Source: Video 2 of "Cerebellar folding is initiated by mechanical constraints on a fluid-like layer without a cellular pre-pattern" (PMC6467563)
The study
The authors use the embryonic mouse cerebellum to test models of how brain folding begins. They measure growth, tissue stiffness, cell behaviour and mechanical stress in two layers: the external granule cell layer (EGL), an outer layer of proliferating granule cell precursors, and the core beneath it.

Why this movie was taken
It is one of the tissue-cutting experiments used to probe mechanical stress. A live sagittal cerebellar slice, 250 µm thick, from an E16.5 mouse (FVB/N strain, no drug treatment) was cut by hand with a stab knife. The cut is 'horizontal': into the core between the EGL and the ventricular zone (VZ), roughly parallel to both, across radially running fibres in the anterior cerebellum. The slice is unlabelled and seen in greyscale under a dissection microscope, in a single panel. The cut was made before the first frame; filming began moments later, with an image every 10 s for 10 min. No clock or scale bar is visible.

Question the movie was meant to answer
What, if anything, happens to the cut edges and the surrounding tissue after a horizontal cut, where, and how fast?

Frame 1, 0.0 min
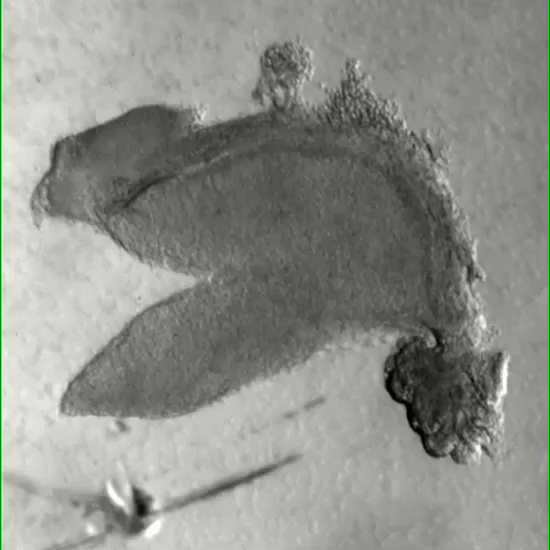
This is the cerebellar primordium a few days before birth, when the cerebellum is only starting to fold. The EGL, a sheet of dividing granule cell precursors, covers the convex outer side beneath ragged tissue that is probably meninges, while the VZ, where radial glia and other neural cells are born, lines the opposite, ventricular side. The core between them holds differentiating neurons and radially running fibres, including glial processes that can mechanically link the inner and outer surfaces. The dark lobulated mass at the posterior end is probably choroid plexus.

Growing layers that are attached to each other can store stress, and a cut reveals it. Because this cut severs radial fibres, tension along them should pull its edges apart; an unstressed core should barely open, and compression should press the edges together.

The cut already gapes as a broad wedge from the anterior side into the core, separating an EGL-side flap from a tapering VZ-side flap, with both still joined through intact posterior core. The smooth, slightly bowed edges suggest that much of the elastic recoil may have happened before filming, though the knife could also have spread them. One frame cannot separate these, so later opening, stasis or closure will be informative.

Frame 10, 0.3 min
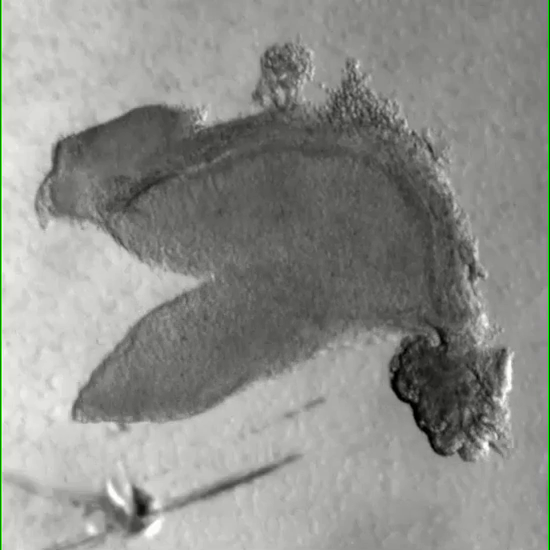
The cut core is still relaxing. The VZ-side flap swings about 4° further from the EGL side in some 20 s, bending toward the ventricle about a cut apex that holds its position. The flap's free tip also draws back slightly, while the EGL-side edge barely moves. Because the apex does not advance, the wedge widens by bending at the intact core hinge rather than by tearing.

Continued opening with no knife in the wound weakens the idea that the blade simply spread the edges, since an elastic tissue forced apart would tend to spring back. It fits release of radial tension, probably with the VZ-side tissue curling as its own uneven stresses relax. Movement over tens of seconds suggests a slower viscoelastic phase rather than growth or cell migration.

The choroid plexus swings posteriorly too, by nearly half as much as the flap tip, so the response is not confined to the wound. It is probably carried passively by its attachment to the posterior core, or by fluid. Flap settling remains possible, but the nearly stationary outer surface argues against drift of the whole slice.

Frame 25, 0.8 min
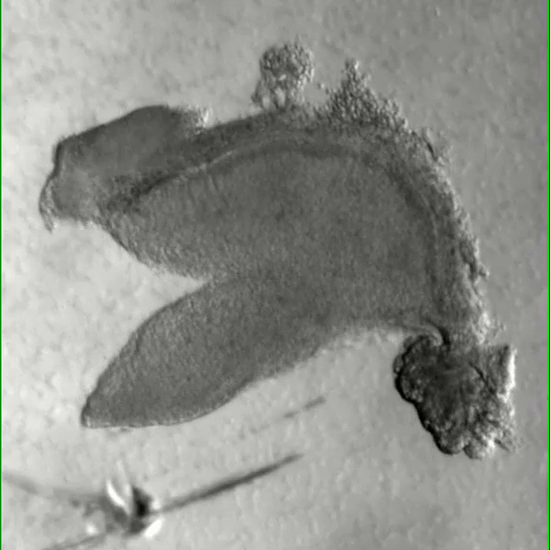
The cut core keeps relaxing gradually, with no snap or reversal. The VZ-side flap swings roughly another 3° toward the ventricle. Its free tip also draws back slightly toward the hinge, and its cut face becomes a little more convex. That rounding suggests the flap is changing shape as well as pivoting. Perhaps the newly freed core side expands relative to the ventricular side, curling the flap, although contraction along the VZ would look similar.

The anterior end of the EGL side now also shifts slightly posteriorly, but its cut edge hardly lifts and the dorsal outer surface stays put. Most of the opening therefore still comes from the VZ side, perhaps because that flap is slender while the EGL side is broader or more anchored. The apex does not advance, so there is still no sign of tearing.

This continuing motion supports slow viscoelastic release of radial tension, but fluid uptake at the cut face could add to the bulging. The choroid plexus again moves posteriorly, probably passively.

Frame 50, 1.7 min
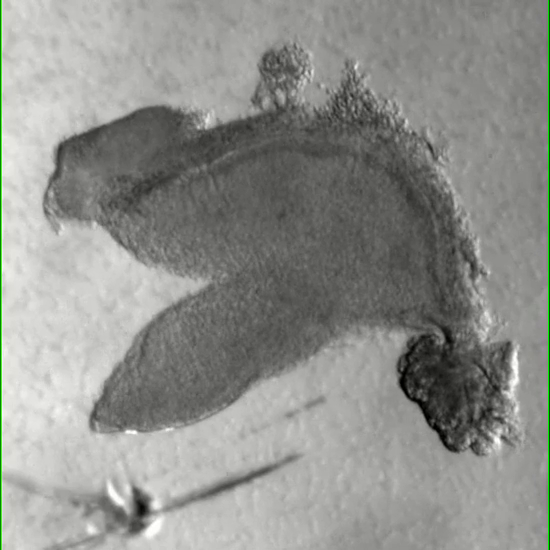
The cut core is still relaxing, but apparently more slowly: the VZ-side flap swings about another 3° toward the ventricle over 50 s, much as it did in the previous 30 s. That decay fits stored stress running down through viscous tissue, whereas growth would be expected to keep a steadier pace.

The flap is also bending. Its cut face becomes more convex, and the ventricular surface creases more sharply near the hinge. The distance from apex to flap tip barely changes, so the tip's drawing back is mainly swing and curl, not clear shortening. The core side may be expanding relative to the VZ side, through stress release or swelling; the outline alone cannot separate these.

The EGL-side cut face stays almost still, although the ragged anterior end tucks slightly posteriorly. The apex does not visibly advance, again arguing against tearing. The choroid plexus keeps shifting posteriorly, perhaps carried by the posterior attachment or by fluid.

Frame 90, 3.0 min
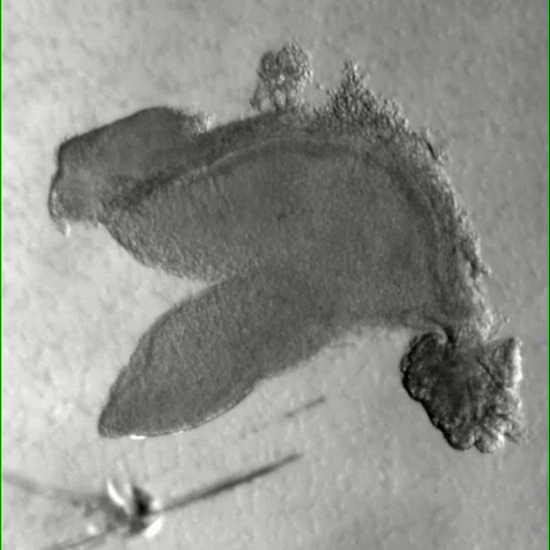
The cut core is still opening, but stored stress is running down. The VZ-side flap turns about another 3° toward the ventricle over 80 s, continuing the slowdown from similar turns in 50 s and, before that, 30 s. The motion is smooth, without a snap or reversal, as expected if residual stress is drained by viscous resistance within the tissue, with the surrounding fluid perhaps adding some drag.

The flap's apex-to-tip distance barely changes while its cut face becomes slightly rounder near the hinge, so bending still dominates over shortening. The apex again does not advance, so the intact core holds without tearing. Slow swelling at the exposed core could still contribute to the rounding, since it too would slow with time.

The EGL-side cut face stays almost fixed, although its ragged anterior end tucks slightly further posteriorly. This asymmetry probably reflects the slender flap's greater freedom to bend, so it does not show that the EGL side was unstressed. The choroid plexus shifts only slightly, probably passively.

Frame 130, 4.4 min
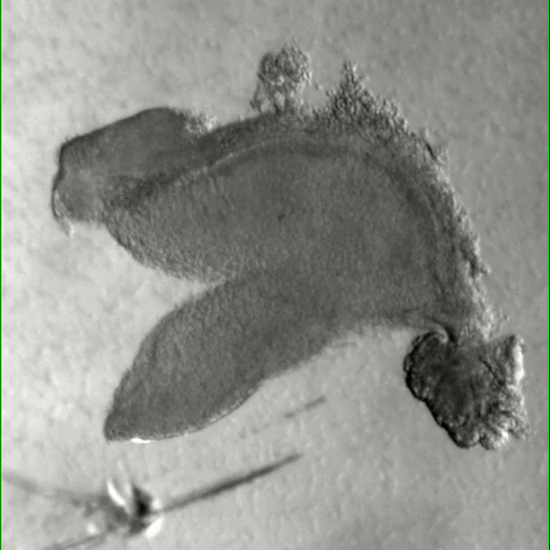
The cut core is still relaxing, but most of the visible stress release is over. The VZ-side flap turns only about another 2° toward the ventricle in roughly 80 s, compared with about 3° in the previous 80 s. Its movement is smooth and never reverses, so the decay continues as expected for residual stress draining through viscous tissue. Fluid uptake at the cut face could slow in the same way and is not excluded.

The flap keeps its length and curved outline, so it is still swinging and bending rather than shrinking. The deepest visible point of the cut may lie slightly more posteriorly. That shift is small, and the ragged anterior end of the EGL side also tucks posteriorly, so the cut faces are probably parting a little where they met; it is not good evidence of tearing.

The EGL-side cut face keeps its shape and the dorsal surface stays put, so the response remains local and asymmetric. Neither side shows healing or re-closure.

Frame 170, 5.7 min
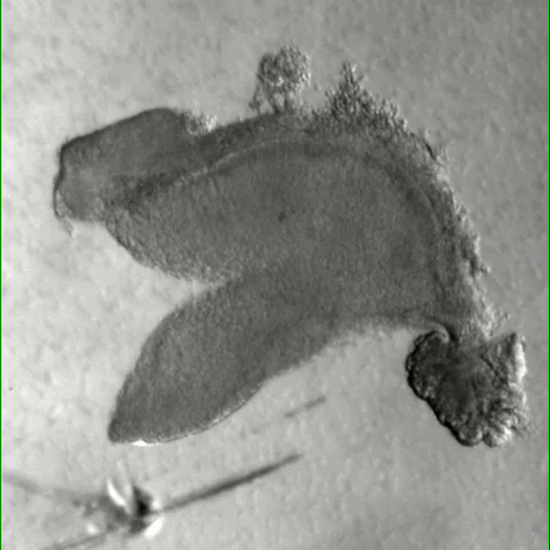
The cut core is still giving way, more slowly than before. The VZ-side flap turns about another 1.5–2° toward the ventricle in about 80 s, only a little less than in the previous interval. This creep keeps the same direction throughout. The continuing decay fits residual stored stress draining through viscous tissue; slow fluid uptake at the cut face could follow a similar course.

The flap keeps its length and its rounded cut face, so the remaining motion is mostly swing about the intact core. The cut apex shows no clear advance, which supports the earlier reading that its faint posterior shift was not tearing.

The EGL-side cut face and dorsal surface hold their positions. The choroid plexus, however, keeps turning posteriorly by about as large an angle as the flap, so the two ends of the ventricular side are still moving together, perhaps through the intact core. The faces stay apart, so there is no sign of elastic closure or active wound contraction within these minutes.

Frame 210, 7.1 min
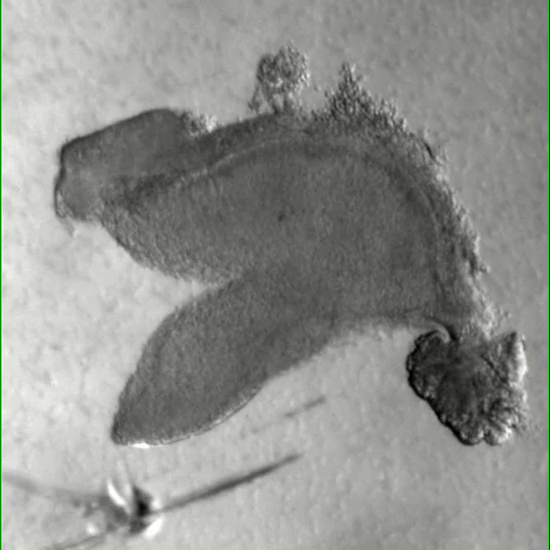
The cut core is now creeping only slightly. The VZ-side flap turns about another 1° toward the ventricle in roughly 80 s, clearly less than in the previous interval, so the release of stress is still decaying. A long viscoelastic tail is the simplest reading, perhaps from cells and fibres in the intact hinge rearranging under residual stress. Slow swelling at the cut face could add to it.

The flap keeps its length and rounded face, and the apex does not visibly advance, so the hinge yields without tearing. The EGL-side cut face and outer surface are essentially still and the choroid plexus has almost stopped, which leaves most of the remaining response to the VZ-side flap. The faces still show no re-closure, so the opening behaves as a lasting release of stress rather than a brief deformation left by the knife.

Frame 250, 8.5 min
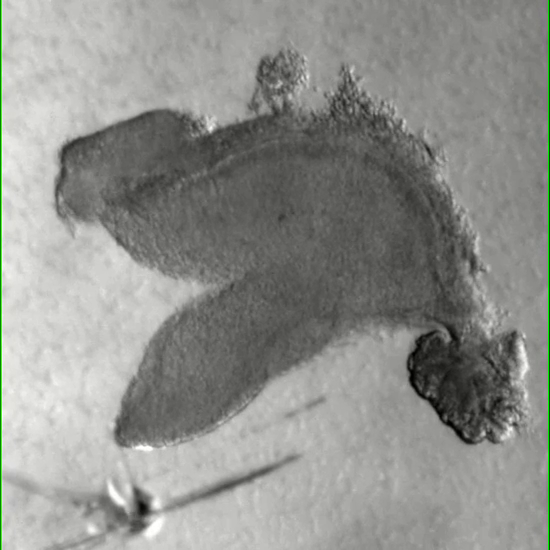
The cut core is still creeping open rather than coming to rest. The VZ-side flap turns roughly another 1.5° toward the ventricle in about 80 s, no less than in the interval before. A single quickly fading recoil would probably have dwindled further by now. The pattern looks more like an early, faster release followed by a slow tail, although steps this small are hard to compare. Gradual rearrangement of cells and fibres in the hinge could produce that tail, as could slow water uptake by the exposed core or slight settling of the free flap; the outline cannot separate them.

The flap keeps its apex-to-tip length and convex cut face, and the apex stays put, so the intact core still bends without tearing. The EGL-side cut face and outer surface barely move, apart from a trace of posterior shift at the anterior end and the choroid plexus. Nothing pulls the wound closed.

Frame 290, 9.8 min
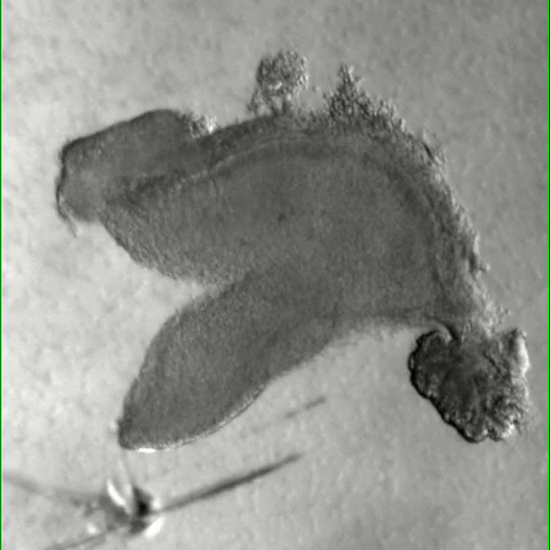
The cut core is still creeping open as the movie nears its end, so it has not reached full mechanical balance. The VZ-side flap turns a little over another 1° toward the ventricle in about 80 s, much as in recent intervals. The early decay therefore gives way to a slow, fairly steady tail, probably hinge tissue yielding under residual stress, with swelling or settling of the free flap still possible. The flap keeps its length and the apex does not clearly advance, so it bends without visible tearing. The EGL-side cut face and outer surface barely move.

Since filming began, the flap tip has swung about 22° around the apex, half of it within 1.7 min and almost two-thirds within three minutes, with no re-closure. The flap's outer half has turned about twice as far as its base, so it has bent as well as swung. The EGL side has contributed too: small steps have turned its anterior part about 3–5° the opposite way. This supports radial tension across the anterior core before the cut, relaxing mostly on the VZ side. Because filming missed the first recoil, and fibres, swelling and flap curling cannot be separated here, the opening does not measure how large that tension was.

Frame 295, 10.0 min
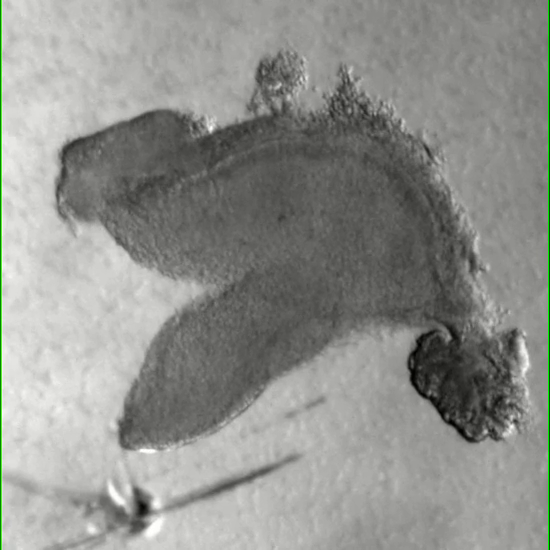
The cut core shows no clear change over these last 10 s or so. At the recent pace of about 1° per 80 s, the VZ-side flap should turn only a fraction of a degree in this time. Its tip shifts barely, if at all, toward the ventricle, too little to tell continued creep from rest. The stillness therefore does not show that the tissue has reached mechanical balance, but it does rule out a late snap or sudden tear.

The flap keeps its rounded cut face, the apex holds, and the EGL side and choroid plexus stay in place. The wound ends the movie open, with no sign of closure. That still fits lasting release of radial tension in the anterior core, probably followed by slow yielding of the intact hinge, while swelling at the cut face or settling of the flap remains possible.

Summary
The E16.5 cerebellum is a layered tissue whose proliferating EGL and growing core are mechanically coupled, partly by radial fibres that can carry tension. Cutting across those fibres left an open wedge in the anterior core by 0.0 min, so the first recoil was missed. The VZ-side flap then kept swinging toward the ventricle about intact core. Its tip turned about 22° around the apex in total, half of that by 1.7 min, then slowed through 5.7 min and crept at about 1–1.5° per 80 s to the end. The flap nearly kept its apex-to-tip length while its cut face became more convex and its outer half turned about twice as far as its base, so it swung and bent rather than shortened. The intact core at the hinge was squeezed along the flap's axis. The EGL side moved much less: its anterior part turned about 3–5° the opposite way, and its anterior end tucked posteriorly, about half of this by 1.7 min. The wound neither closed nor clearly tore deeper. This course fits viscoelastic release of stored stress, probably radial tension, followed by slow yielding at the hinge. Swelling or settling of the flap may contribute.

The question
Partly answered. After the horizontal cut, the edges stay apart and separate further over minutes, mainly because the VZ-side flap moves; the posterior core stays joined. Comparing 0.0 with 1.7 min shows the fastest recorded opening, 4.4 and 8.5 min show the slowing, and 10.0 min shows an open wound. Sustained opening supports radial tension across the anterior core and argues against compression that would press the faces together. It does not give the size of the tension or show that fibres carry it, because the initial recoil is missing, flap bending is mixed in, and the movie shows one slice without an uncut control. The slice does not drift or rotate as one piece: the intact posterior core turns about 4° in the same sense as the flap, while the middle of the EGL-side core hardly turns. In the study's companion slice, cut radially through the EGL, the anterior half also turned for the full 10 min while slowing, by about 6°, so a minutes-long tail is not specific to a horizontal cut.

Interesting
1. The flap's cut face rounds as it swings (mostly 0.0 to 4.4 min). The core side may expand relative to the VZ, through released stress or swelling. The bending is clear; its cause is uncertain. Strain mapping with sparse nuclear labels, in media of different osmolarity, could separate these.

2. Early opening gives way to slow creep (after about 5.7 min). Elastic recoil may be followed by cell rearrangement or fibre slippage at the hinge. I am moderately sure of two phases, less of their cause. Filming laser cuts from the first second, with and without blebbistatin and in fixed slices, would test passive against actomyosin-dependent relaxation.

3. The choroid plexus swings posteriorly about its attachment, turning about 14° and moving roughly half as far as the flap tip, and the anterior end of the EGL side tucks inward. Both are about half done by 1.7 min, like the flap. The shared timing suggests that the cut redistributes stress through the intact core, but settling or fluid drag could contribute. In the radially cut companion slice the choroid plexus hardly turned (under 0.5°), so the swing does not occur in every cut slice. I have only moderate to low confidence in long-range coupling. Tracking uncut slices, and cutting after removing the choroid plexus and meninges, would test it.

